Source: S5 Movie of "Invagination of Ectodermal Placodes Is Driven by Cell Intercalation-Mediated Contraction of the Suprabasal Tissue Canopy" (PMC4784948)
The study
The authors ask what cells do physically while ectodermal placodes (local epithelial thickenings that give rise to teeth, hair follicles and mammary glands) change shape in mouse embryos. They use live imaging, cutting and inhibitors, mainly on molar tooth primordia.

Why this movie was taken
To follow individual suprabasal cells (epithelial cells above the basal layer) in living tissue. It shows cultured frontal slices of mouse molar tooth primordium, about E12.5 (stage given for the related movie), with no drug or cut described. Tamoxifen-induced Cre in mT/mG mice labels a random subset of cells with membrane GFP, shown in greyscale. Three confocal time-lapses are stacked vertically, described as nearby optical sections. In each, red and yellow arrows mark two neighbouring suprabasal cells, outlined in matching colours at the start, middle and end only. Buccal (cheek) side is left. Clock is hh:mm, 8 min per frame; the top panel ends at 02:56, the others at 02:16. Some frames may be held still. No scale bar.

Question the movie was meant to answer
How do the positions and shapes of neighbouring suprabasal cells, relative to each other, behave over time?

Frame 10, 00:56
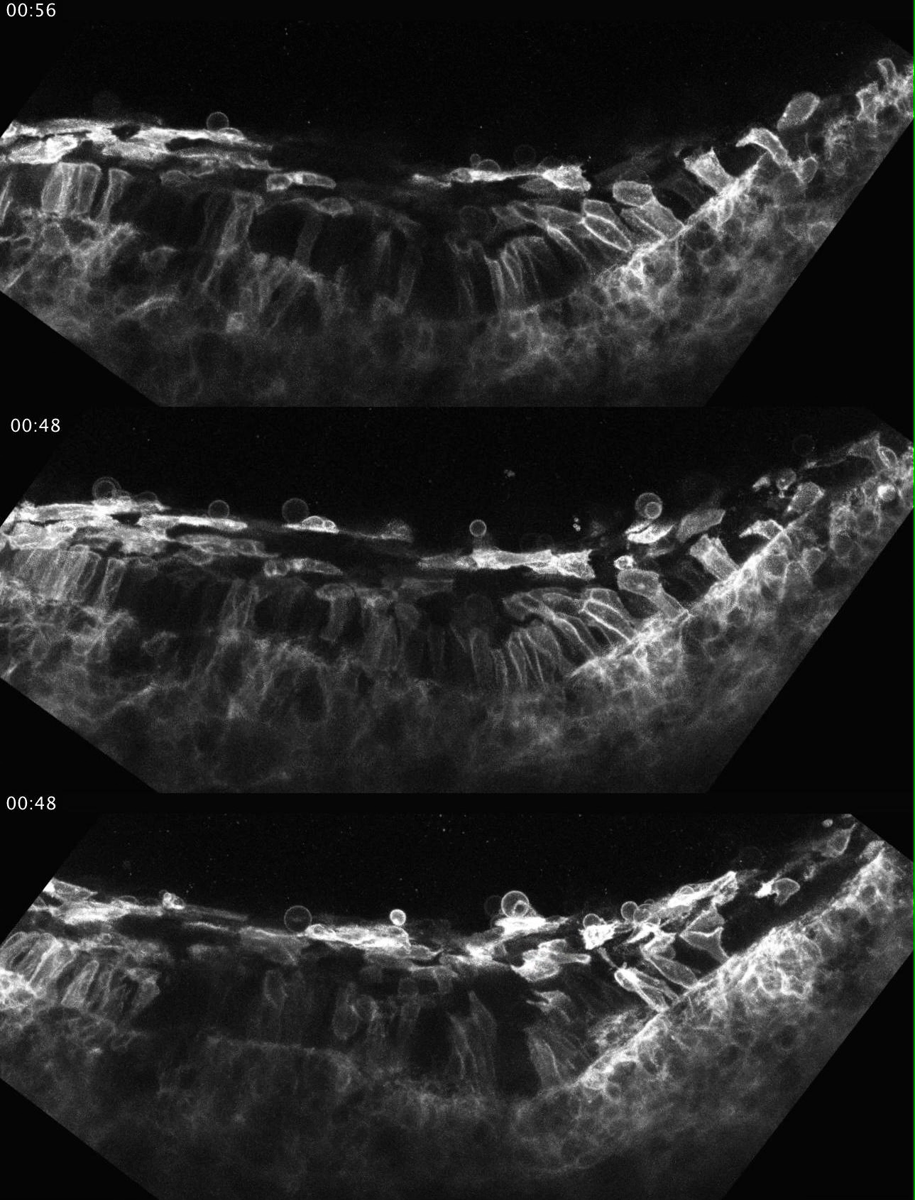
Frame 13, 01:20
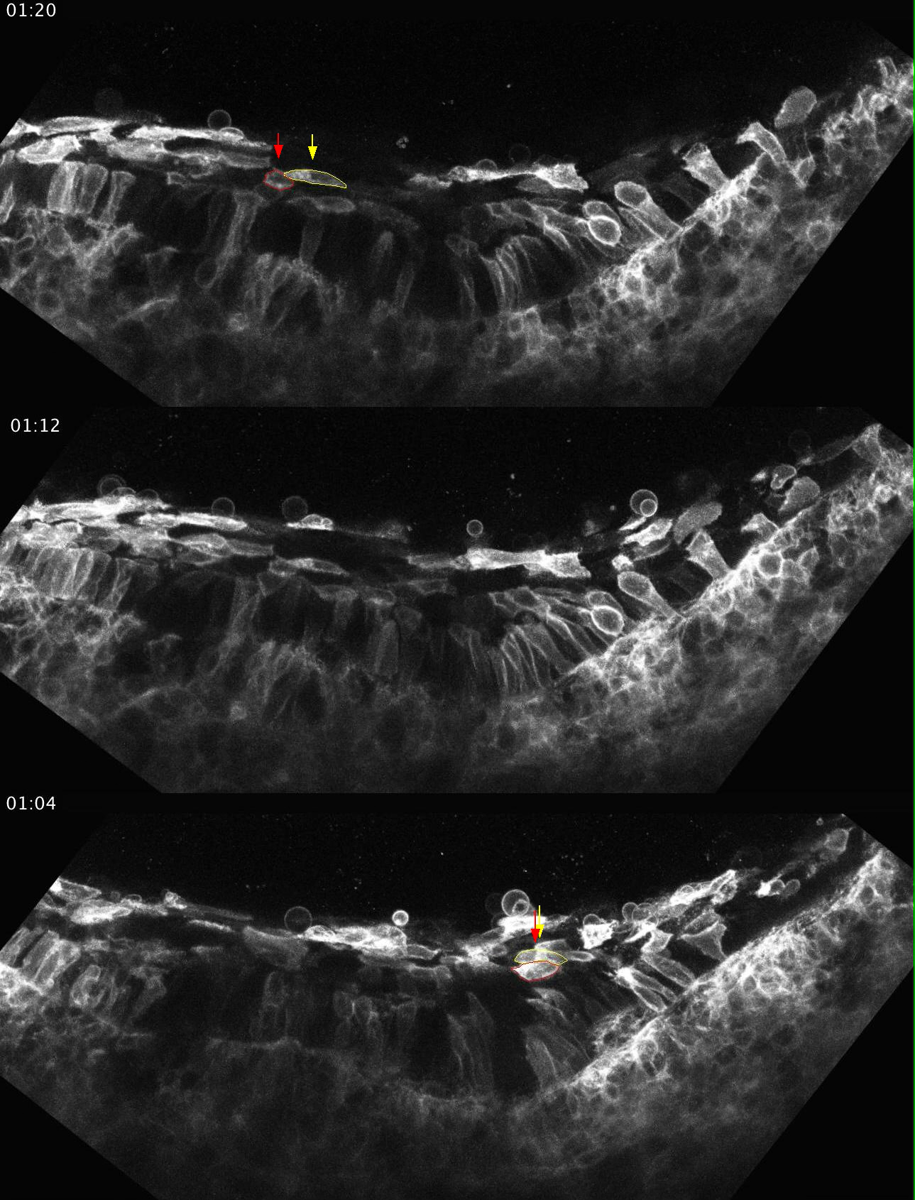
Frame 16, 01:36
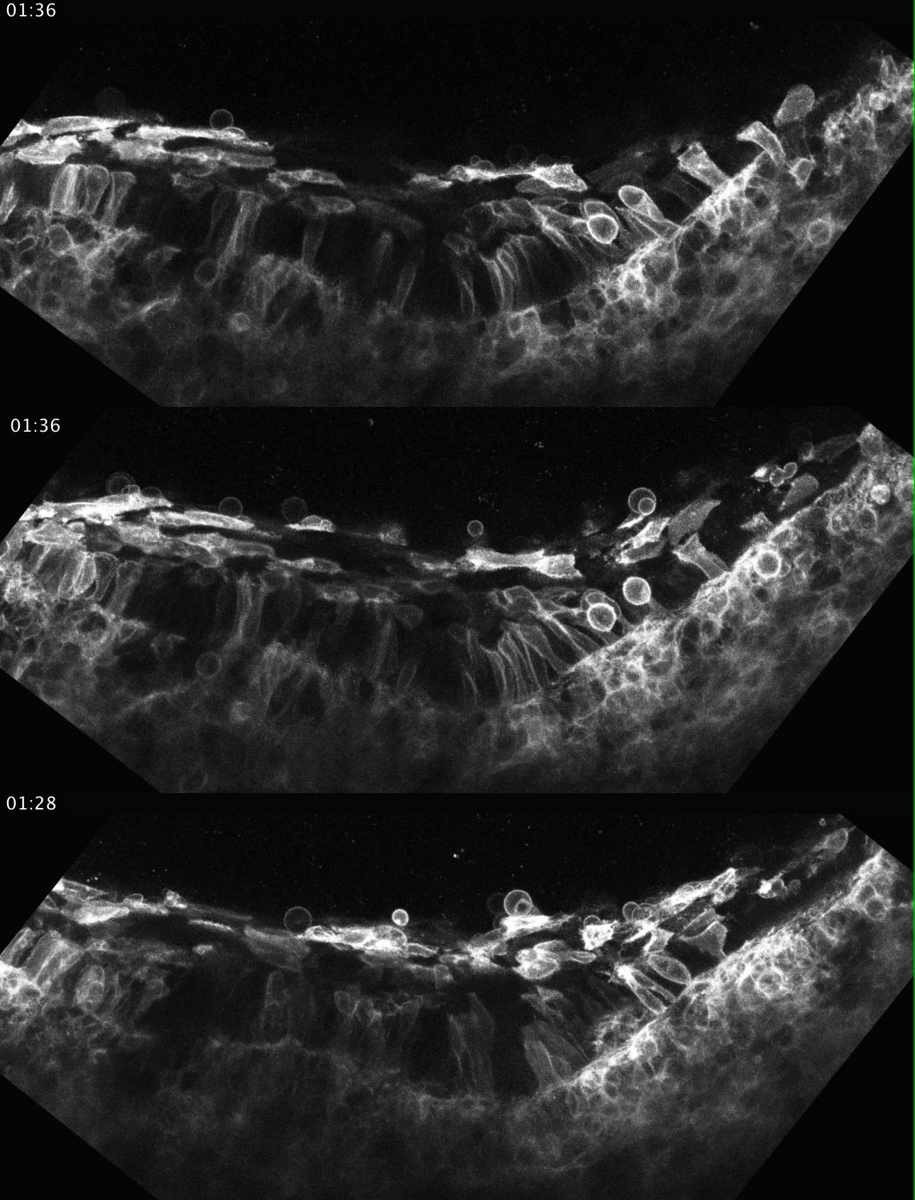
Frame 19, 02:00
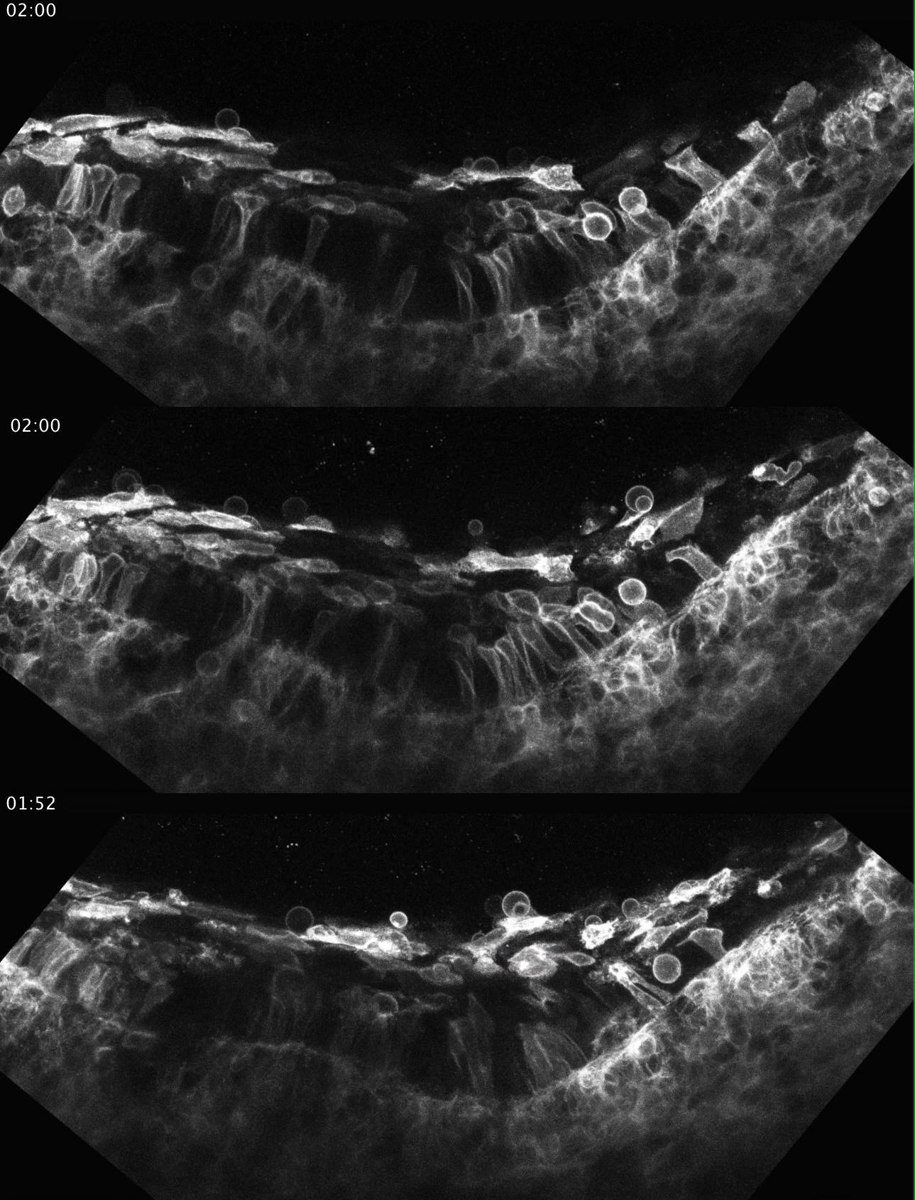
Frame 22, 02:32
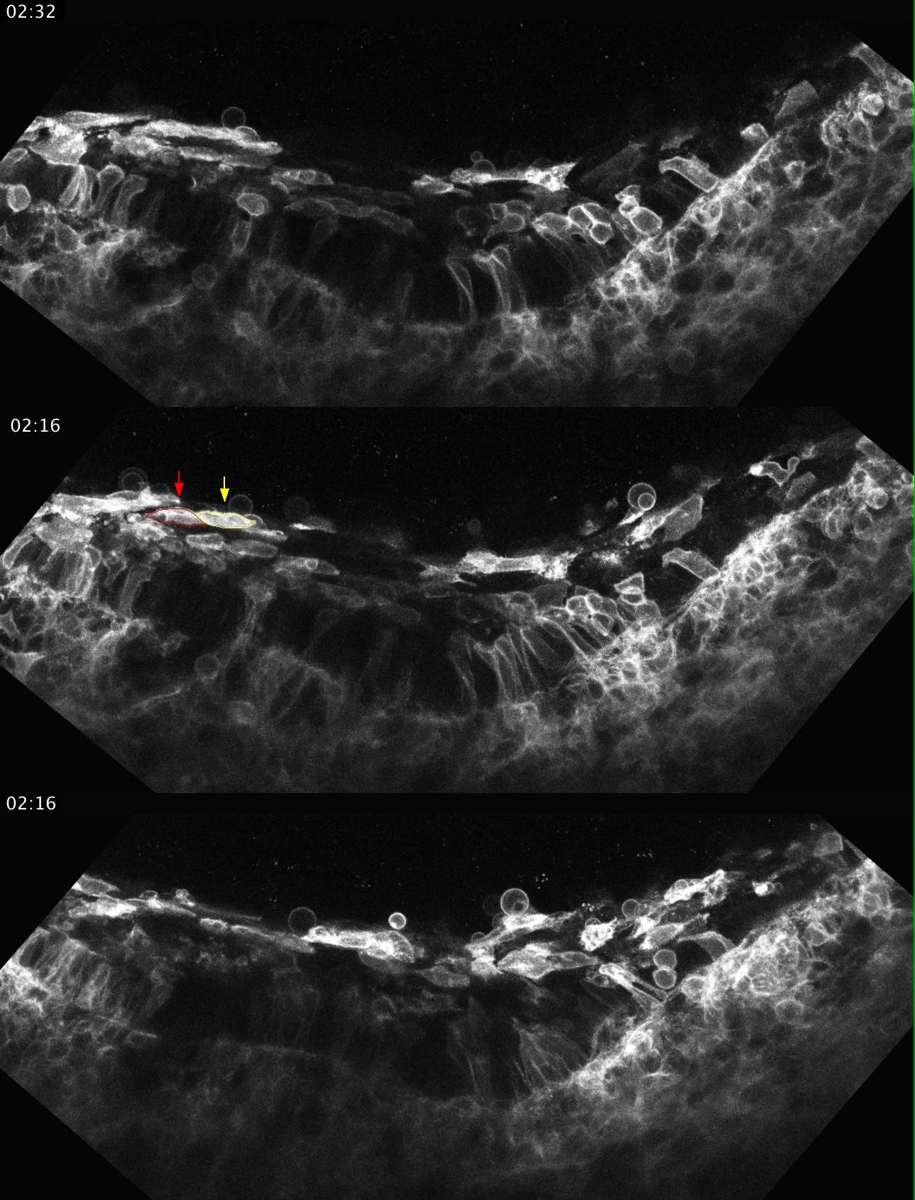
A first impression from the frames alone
A thin lingual process with a small terminal swelling grows into a broad leaf-shaped profile. Around the middle of the movie the profile above the lower cell has a thin lingual extension with a swollen tip. Later the swelling is pear-shaped, and by the last bottom image it is a wide leaf comparable to a cell body. Either cytoplasm moves through the bridge, so the cell advances lingually by refilling its own protrusion, or a third cell enters the plane and wedges in. The first would mean that one cell spans both sides of its partner and that the outlined overlap misses part of it. The second would make this a three-cell intercalation.

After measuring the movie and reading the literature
Unoutlined lobe questions one cell-passing example
In the single tooth-placode cell pair (1 of 8 plotted) reported as moving right past each other, a body-sized lobe outside the drawn outlines swells where the upper cell's leading end had been, and one optical section cannot show whether it belongs to that cell or to a third one.

When cells of a contracting canopy exchange places, it matters whether one passes the other or stretches across it. The first reader noticed that, above the lower cell of the bottom slice, a lingual process with a swollen tip becomes a leaf. This is one event, in 1 of 3 marked pairs; it did not recur in the 2 other movies opened.

The tests that would settle whose lobe it is, adjacent planes and a nuclear label, could not be run: the middle slice shows other cells.

What is seen: a bright-rimmed swelling of 131 px at frame 10 becomes a lobe of roughly 440-590 px at frames 22-25, near the 505 px of the final yellow outline. Landmarks stay sharp and track well. But the swelling does not start in empty space: at frames 5-8 the lingual body of the originally outlined yellow cell lay there (301-392 px).

Is the lobe that cell? For: it appears at the yellow tip without a gap frame, and the bridge stays above background. Against: at its first frame the tip jumps 6 px and brightness rises from 117 to 165; a transverse peak stands at its buccal end in frames 9-21; optical flow does not lead from the yellow tip to the leaf tip; thresholded area shows no thinning. A pinched neck or local tilt can mimic the boundary, and overlap can mislead flow, so these do not exclude one cell. I put the yellow cell at 45% (two-lobed 27%, switched outline 18%), a third cell at 48%, a shoulder-cell tip at 5% and artefact alone at 2%. Cytoplasmic flow is untested.

Why it matters, narrowly: this is the pair of Fig 2H-I, said to be the one that moves right past, the only one of 8 lines below zero in Fig 2R. Outlines give centroid offsets of about +30, +5 and -7 px (-10 finally by hand polygon). Adding the lobe gives about +15 to +17 px. If the lobe is a third cell, the published crossing stands. The other 7 lines also fall, so the general claim of intercalation does not depend on this pair.

The leaf is visible but unlabelled in Fig 2I; Figs 4 and 5 do not show it. The nearest opened paper is the source itself; what is left as new is the identity question in one pair. The bottom clock runs on over frozen images, so rates are approximate.

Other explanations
(B) A third labelled cell enters the plane or wedges in (about 48%). FOR: closed and brighter rim from frame 9, 6 px tip jump at onset, transverse peak at frames 9-21, growth while landmarks stay sharp. AGAINST: it appears at the previous yellow tip without a gap; brightness had already begun to rise at frames 7-8 (98, 117 from 80-86); no strong transverse membrane at frames 22-25. The middle panel registers weakly (r 0.24-0.30) and shows other cells, so it cannot test this.
(C) Tip of a shoulder-cell protrusion (about 5%). FOR: a strand reaches the swelling at frames 10-11. AGAINST: the swelling precedes contact and stays afterwards.
(D) Drift, global defocus, splicing or scaling as sole cause (about 2%): landmarks track; held frames affect timing only.
Local tilt or z-shift of an unchanged cell is a version of A or B and is not excluded; it needs no cytoplasmic flow.

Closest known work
Nearest, opened: PMC4784948 (source). Same: this very pair, intercalation, lateral protrusions. Left as new: only the note that an unoutlined body-sized lobe makes the crossing in this one pair uncertain.
PMC11192418 (opened, passages): incisor suprabasal cells converge, interdigitate and intercalate; lateral cell bodies extend centripetally; no swelling second lobe in passages read.
PMC7217937 (opened, passages): centripetal apical protrusions in salivary placode; no two-lobed suprabasal cell in passages read.
Not opened (search openings only): PMC4760321 (molar stratification), PMC4388528 (palate intercalation), PMC6391022 (cytoplasm flow into blebs of zebrafish germ cells, another cell type).

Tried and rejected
Adjacent-plane check: the middle panel shows other cells. Thresholded area: merges with debris, and shows no clear dip. Dense optical flow: good on landmarks (bright debris 606 to 595, bleb 527 to 514) but its yellow tip ends at 573-575, not at the leaf tip, so it does not support tip continuity and may fail inside overlapping cells. Kymograph: saturated. Automatic tip trace, run at review: shows a stepped advance, which weakened my earlier claim of smooth continuity and lowered its probability. Division: no rounding seen in the pair, unlike nearby round cells.

